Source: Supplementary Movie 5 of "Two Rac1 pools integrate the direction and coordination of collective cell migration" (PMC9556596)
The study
The authors image border cell groups in cultured Drosophila egg chambers, follow their actin, and use light-controlled Rho-family GTPases to ask how the cells' direction and coordination are controlled.

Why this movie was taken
It is part of a test of Cdc42 in actin flow at leading protrusions. Border cells express PA-Cdc42T17N, a photoactivatable dominant-negative Cdc42, and LifeAct-GFP (F-actin). Blue light is applied to the protrusion tip of a leader cell every 10 s; the supplement says a dotted circle marks the lit region. Only maps computed from one central plane are shown, not fluorescence. Left: PIV, arrows give flow direction, colour gives speed (0 to 5, probably µm/min). Middle: divergence (0 blue to -1 red, arbitrary units); negative values mean converging flow. Right: flow direction relative to cell motion, as cos(θ) (printed 0 blue to -1 red); negative is retrograde, positive anterograde. Clock 0 to 200 s, 21 frames; no scale bar visible in the frames seen.

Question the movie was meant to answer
Does inhibiting Cdc42 at the protrusion tip affect the speed, convergence or direction of actin flows there?

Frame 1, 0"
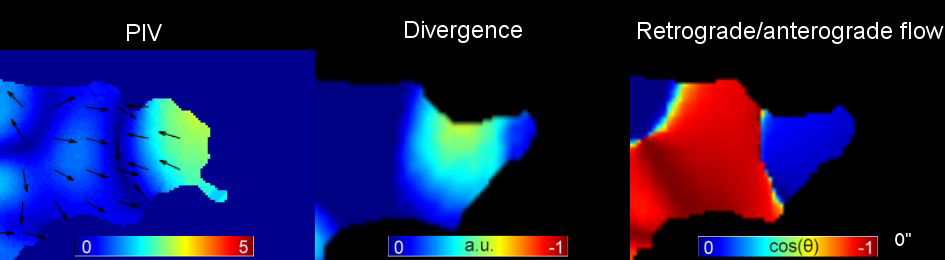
Border cells are a small cluster of follicle cells that delaminate from the egg chamber's anterior epithelium and migrate between nurse cells toward the oocyte, with a leader cell extending a large protrusion. From other work, guidance receptors and Rac, which is most active in the leader (PMC8547955), drive actin assembly at its front, while myosin II contracts the network. Cdc42, another regulator of actin and polarity, is the protein in question: light frees a dominant-negative Cdc42 at the tip, which should sequester the activators of the endogenous protein. The test is whether F-actin flow there then changes speed, converges differently or reverses.

At 0 s, the nearest this movie offers to a baseline since the light may already be on, the leader's actin moves as two opposed streams. Tip actin sweeps back toward the cell body at about 2 to 3 on the speed scale, while actin in the body creeps toward the protrusion at roughly 1. They meet at the protrusion's base, and the network converges moderately from there into the protrusion, consistent with tip assembly feeding a contractile zone, though neither assembly nor myosin is imaged. The direction map splits at the same boundary, but its printed scale would make tip flow non-retrograde, contradicting the arrows, so I rely on the arrows. The protrusion's outline also differs between maps, so fine positions should not be matched across them.

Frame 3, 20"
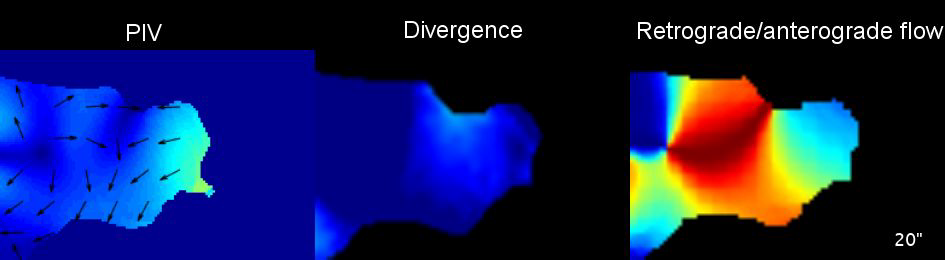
The leader's actin stops converging head-on. Tip actin still flows rearward, but both it and the forward stream from the body now bend toward the same flank, so the sharp boundary between them becomes a gradual turn. Convergence in the protrusion weakens first, by 10 s, while tip speed is still near 3; by 20 s the tip has slowed to roughly 2 and convergence is only slight.

So the protrusion is compacting its actin network less, probably because inflow from the tip is weaker and sideways flow carries actin along rather than piling it up. Losing Cdc42 activity could do this by reducing tip assembly or the contractile pull behind it. But only a few light pulses can have acted, and the turning also involves the unlit body, so a spontaneous fluctuation or cluster movement could explain it too. The flow has not reversed; a sustained drop would strengthen the case for Cdc42.

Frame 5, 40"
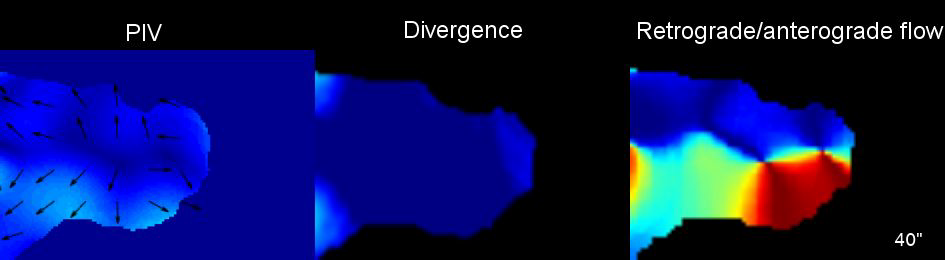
The leader's protrusion has nearly stopped gathering actin. Tip flow slows first, from about 2 to 1 by 30", while a weak stream from the body still runs forward to meet it. By 40" that stream is gone: actin along one flank moves outward and back toward the body, while the other flank spreads outward and, near the front, forward. Convergence falls to about zero except for a faint rim at the tip. The map stops at zero, so only the arrows show the spreading.

Losing the forward stream as well as tip inflow suggests a weakened contractile zone that had drawn actin from both sides, probably because less Cdc42 activity lowers myosin-driven pull or tip assembly. Retrograde flow has now reversed locally, but slowly, and direction is least reliable where motion is weakest. The protrusion keeps its length, so this is not collapse. Cluster movement or spontaneous fluctuation remains possible, though the continuing drop strengthens the case for Cdc42.

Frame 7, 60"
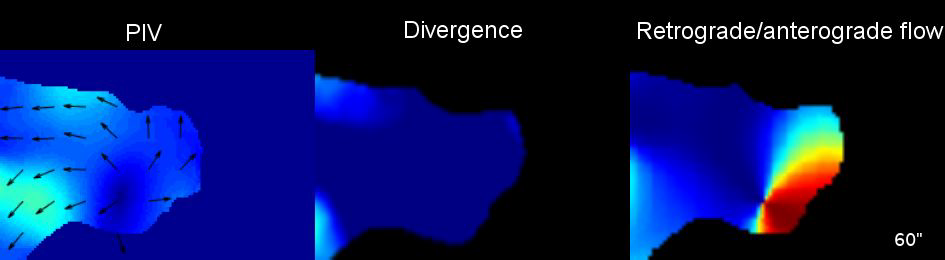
The leader's actin is no longer just stalling: it now parts around one slow point near a flank of the protrusion's base. Behind that point, by 50", the scattered flow has become a coherent stream into the body, speeding up from about 1.3 to just over 2 by 60". Ahead of it, actin creeps forward at about 1, then turns increasingly toward the opposite flank. The tip's faint convergence rim fades, leaving measurable convergence mainly at the body's margins.

This refines my earlier idea of weakened contraction: force may instead have shifted toward the body, where contraction could draw actin rearward once the tip no longer supplies or anchors a contractile network. Local Cdc42 loss could cause that, though myosin is unseen. The front edge also retreats slightly by 60" in all three maps, so whole-cell retraction or cluster movement could contribute to the rearward stream. The faster body flow argues against a general slowdown of actin.

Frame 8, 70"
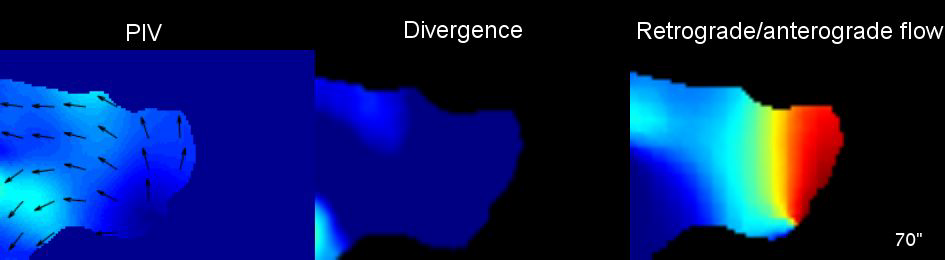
The leader's actin is drawing more of the protrusion into the rearward stream. At 60" the flow parted around a slow point near one flank of the protrusion's base; by 70" that divide is gone, with the slow zone displaced toward the front of the same flank. Base actin now runs across and back into the body, while tip actin moves mostly sideways at about 1 or less, with almost no component left along the protrusion's forward axis. The body stream stays near 2, and convergence remains at the body's margins.

Probably the body's contractile pull now reaches further into the protrusion as the locally reversed flow fades, but this does not restore the original fast tip inflow. A slight front retreat, clearest in the flow map, leaves retraction possible. The direction map changes far more than the arrows do because its reference, presumably the cell's own direction of motion, swings by roughly 60° toward the flank the tip actin is heading for; the body actin has not reversed. Measured against that new direction the sideways tip flow still counts as forward, so whether the reversal is over depends on the reference: it has faded along the protrusion's axis, but tip actin is not yet retrograde relative to cell motion.

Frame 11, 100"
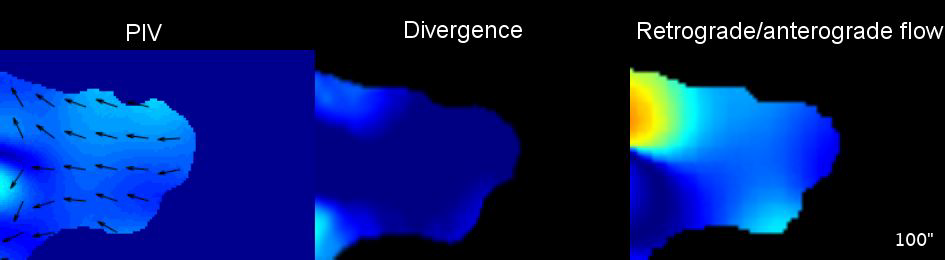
The leader's actin has resumed retrograde flow through the whole protrusion, but without the original compaction. The sideways tip flow turns rearward progressively, diagonal throughout the protrusion by 90" and nearly straight back by 100", when speed recovers to roughly 1 to 1.5, still below the starting 2 to 3. In the body the stream forks toward opposite flanks, where marginal convergence strengthens slightly by 100", while the protrusion stays near zero.

Actin is thus carried through the protrusion almost as a sheet and gathered further back, probably by contraction at the body's flanks. The front edge holds nearly steady, so retraction alone explains this poorly; tip assembly may be replacing the departing actin. Recovery of flow under the stated pulses weakens the case that Cdc42 is required for retrograde movement itself; lost convergence is the more lasting change.

The direction map shows the same turn to retrograde, provided its printed scale is read in reverse and its reference stays where it moved at 70".

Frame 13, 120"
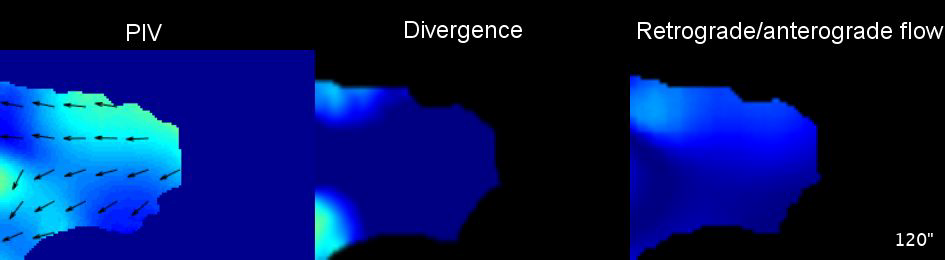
The leader's protrusion now moves rearward faster and begins to shorten. By 110" actin along one flank has sped up by about a third, to about 2, and this persists at 120", while the opposite front corner stays near or below 1. The front retreats in all three maps, by roughly a tenth of the mapped length, mostly beside the fast stream and little at the slow corner.

Tip assembly, which I suggested at 100" was replacing departing actin, is therefore probably no longer keeping pace. Convergence inside the protrusion stays near zero, so much of the flow could be the protrusion being hauled back as a unit rather than treadmilling; whole-cluster movement would look similar.

The body's two streams swing toward a common rearward direction, yet convergence rises at its flanks, most on the slow corner's side, where contraction probably gathers the incoming actin. Retrograde flow that comes close to its starting speed along one flank further argues that Cdc42 is not needed for movement itself, whereas compaction within the protrusion has not returned.

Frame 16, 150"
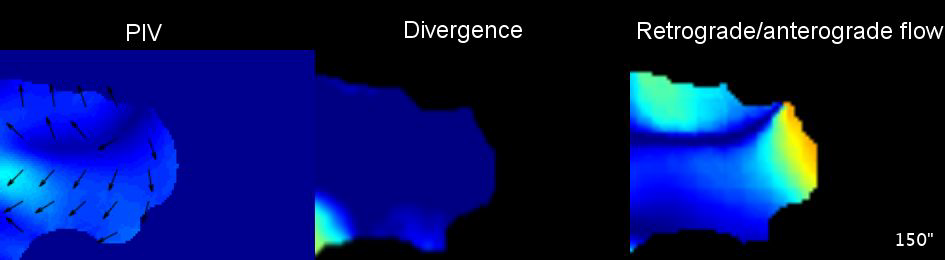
The leader's actin stops moving back as a sheet and splits toward opposite flanks. The fast flank slows first, from about 2 to roughly 1.5 by 130" and below 1 by 140", then turns outward, beginning in the body. By 150" a slow seam runs forward through the protrusion. On its other side the stream into the body persists at about 1.5 to 2, while tip actin moves sideways at just under 1 with little rearward component.

Convergence disappears at the formerly fast flank but persists at the body's opposite flank, peaking there at 140", with a faint patch at the formerly slow front corner. Contractile pull has probably become one-sided, leaving the rest of the network to spread, though the clipped map cannot show spreading.

The front is no longer clearly retreating, so the unit-like hauling suggested at 120" was at most brief, but the lost ground is not regained: the protrusion is now shorter by nearly a fifth of the mapped length at the start. A second loss of tip inflow under repeated pulses suggests unstable flow rather than a steady Cdc42-dependent decline; spontaneous fluctuation remains possible.

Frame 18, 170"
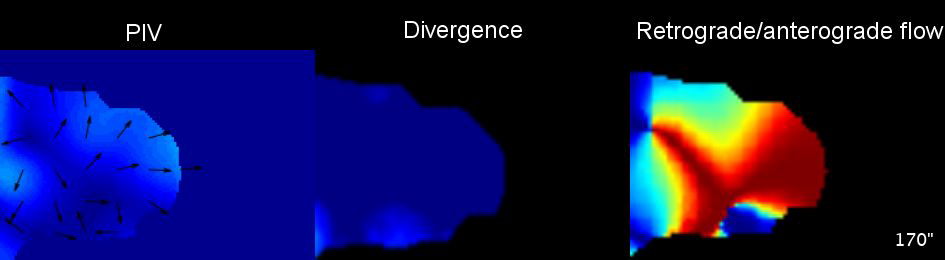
The leader's actin reverses through most of the protrusion, this time more broadly than the patch at 40". By 160" it spreads from the slow seam, sideways and forward at the front but still rearward along the opposite flank. By 170" nearly the whole front moves forward at roughly 1 to 1.5, leaving one small rearward pocket on that flank, where opposing flows meet with weak convergence.

The body's rearward stream slows below 2 and its flank convergence fades, so even the one-sided pull I inferred at 150" is probably relaxing. With less rearward pull, the network could be carried outward: the front edge advances slightly in all three maps by 170". Renewed protrusion growth or forward cluster movement would also do this, since flow here may not be corrected for cell motion.

A repeated, wider reversal makes misdirected flow under Cdc42 inhibition more plausible, and tempers my 70" view that reversal was merely transient. Without an unlit control, spontaneous oscillation remains possible.

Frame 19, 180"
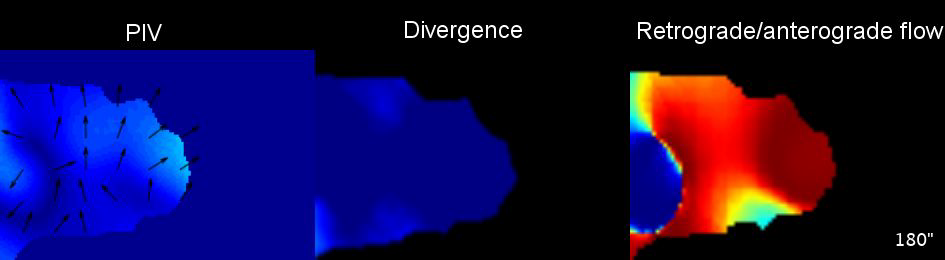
The leader's forward flow narrows to the front of the protrusion, while actin behind it swings sideways across the base toward one flank. Flow is fastest at the front, near 1.5, where actin moves diagonally forward, the edge advances again in all three maps and the tip tapers. The rearward pocket on the other flank has nearly gone: actin there turns inward and crosses the base, and convergence is slight on the flank it heads for. Rearward flow survives mainly as a weaker island in the body, sharply divided from the sideways stream. The direction map shows forward flow almost everywhere, but its reference has swung again, toward the flank the base actin is heading for, so it counts much sideways motion as forward.

The network is therefore parting between body and protrusion, the opposite of the opening pattern. Actin at the front probably slides outward with the growing edge because little contractile pull holds it back. The remaining rearward island argues against simple forward movement of the whole cluster, though a sideways swing of the cell could contribute to the crossing flow. Loss of rearward flow from the protrusion since 170" fits misdirected flow when Cdc42 is inhibited, but the earlier recovery means oscillation is not excluded.

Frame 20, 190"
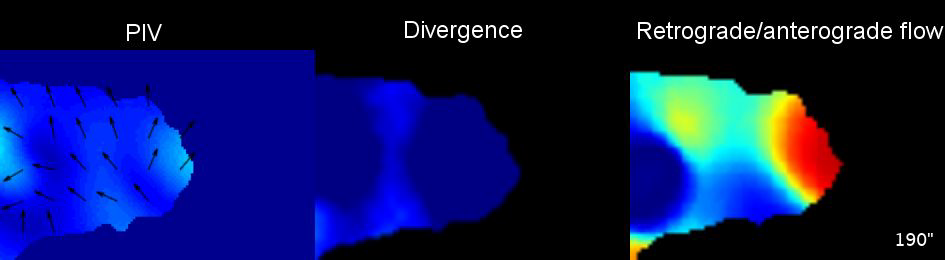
The leader's forward flow is confined to the tip as the sideways actin behind it turns rearward over much of the protrusion. Rearward motion now fills the flank that held the small pocket and joins the body's island, which speeds up to about 1.5. On the opposite flank the base actin still runs mostly sideways. Only the front cap moves forward, diagonally and at about 1 to 1.5, and its edge advances slightly again in all three maps.

Actin now parts within the protrusion, so new assembly probably fills the gap behind the advancing edge, though network thinning would look similar. A faint band of convergence spans the base, where rearward actin slows before entering the body. Contractile pull may be re-engaging there, although compaction remains far weaker than at the start.

The second broad reversal has thus faded within about 20 to 30 seconds everywhere but the cap, favouring unstable, fluctuating flow over sustained anterograde flow under Cdc42 inhibition.

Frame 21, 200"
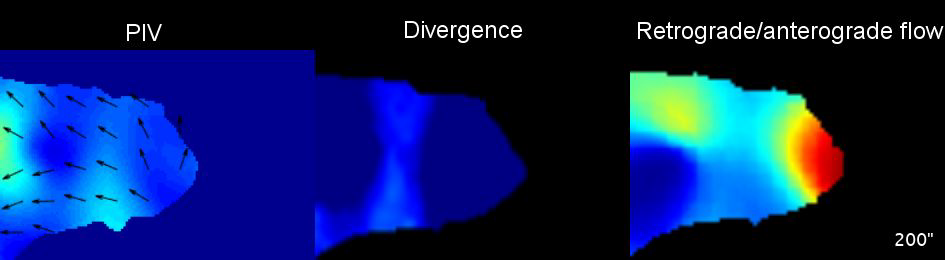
The leader's actin resumes rearward flow across both flanks of the protrusion and begins to compact again at its base. The flank that was still moving sideways at 190" now turns rearward, and the forward-moving cap slows to roughly 1 or less as it turns mostly sideways. The convergence band strengthens across the base, most on the flank where rearward flow is fastest, near 1.7.

The compaction differs from the opening head-on meeting: rearward actin piles up as it slows toward a sluggish zone, behind which body flow accelerates to about 2 to 2.5. Contraction or stronger anchorage there could brake it. The front advances at most slightly, so retraction is unlikely to drive the flow.

Convergence thus recovers partly despite the stated pulses, to well under half its opening peak, tempering my view that its loss was lasting. Overall, Cdc42 inhibition coincides with weaker, displaced convergence, unstable flow direction and tip flow below half its opening speed for most of the movie, interrupted by a partial recovery around 100 to 130 s; without an unlit control, this movie cannot establish cause.

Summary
Border cells migrate as a cluster, and the leader's protrusion is thought, from other work, to combine actin assembly at the tip with myosin contraction behind it. At 0 s tip actin flowed rearward at about 2 to 3, met slower forward flow from the body, and the network compacted within the protrusion and at its base. By 40 s, under the stated light pulses, both inflows had weakened, convergence was nearly gone and some actin moved forward. Body actin then streamed rearward, and by 100 to 120 s rearward flow filled the protrusion again, but converging actin gathered at the body's flanks. The front retreated meanwhile, by nearly a fifth of the mapped length by 150 s. From 140 s the stream split. At 170 s most protrusion actin moved forward; by 180 s forward flow had narrowed to the front while the base flowed sideways. The front regained roughly two thirds of the lost ground by 200 s. Rearward flow returned from 190 s, and weak convergence reappeared at the base. Probably the lit protrusion could not hold a stable contractile zone, so actin drifted between rearward, sideways and forward flow. Neither myosin nor assembly was imaged.

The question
Partly: all three features change. Convergence is most affected: moderate at 0 s (peak about 0.5), almost absent from the protrusion from 30 s, and only weakly back at 200 s (about 0.15). Direction becomes unstable, with sideways and forward flow at 60 s, rearward at 120 s, mostly forward at 170 s and largely rearward at 200 s. Speed at the tip falls below half its opening value by 30 s and stays there for most of the movie, apart from a partial recovery at 100 to 130 s, to about 2 along one flank. The direction map fits the arrows only if its printed scale is reversed and its reference, presumably cell motion, is allowed to swing, by about 60° between 60 and 70 s; its 130 s panel repeats the 120 s one.

In the companion wild-type movie, flow behind the tip stays rearward at about 1.5 to 2.5 from 40 to 190 s, with sideways or weakly forward flow only at the outermost tip. In the companion movie lit at the tip to activate Cdc42, flow stays largely rearward and converging. So reversal through most of a protrusion is unlikely to be a general effect of the light or of normal fluctuation, which favours Cdc42 loss as the cause. These are single cells, with no clear pre-light period here, so this is support rather than proof.

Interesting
First, the protrusion's flow reverses twice, partly at 40 to 60 s and broadly at 160 to 170 s, with recovery between. This could be a contractility cycle unmasked by Cdc42 loss, or spontaneous fluctuation. Confidence is low with so few cycles; longer recordings of myosin and actin, with and without light, would test it.

Second, body actin speeds up rearward by 60 s while protrusion actin stays slow, and convergence moves to the body's flanks. Contraction may relocate when the tip is disabled. Confidence is moderate for the shift, low for the cause; imaging myosin across the cluster, or locally inhibiting Rho in the body, would test it.

Third, the front retreats while protrusion actin flows rearward without compacting, at 100 to 120 s, and advances while tip actin flows forward, from 170 to 190 s. Weaker rearward pull may let the network ride with the edge, or the whole cell may simply be moving. Confidence is low; flow corrected for cluster motion, with photobleached actin marks and a membrane label, would separate these.

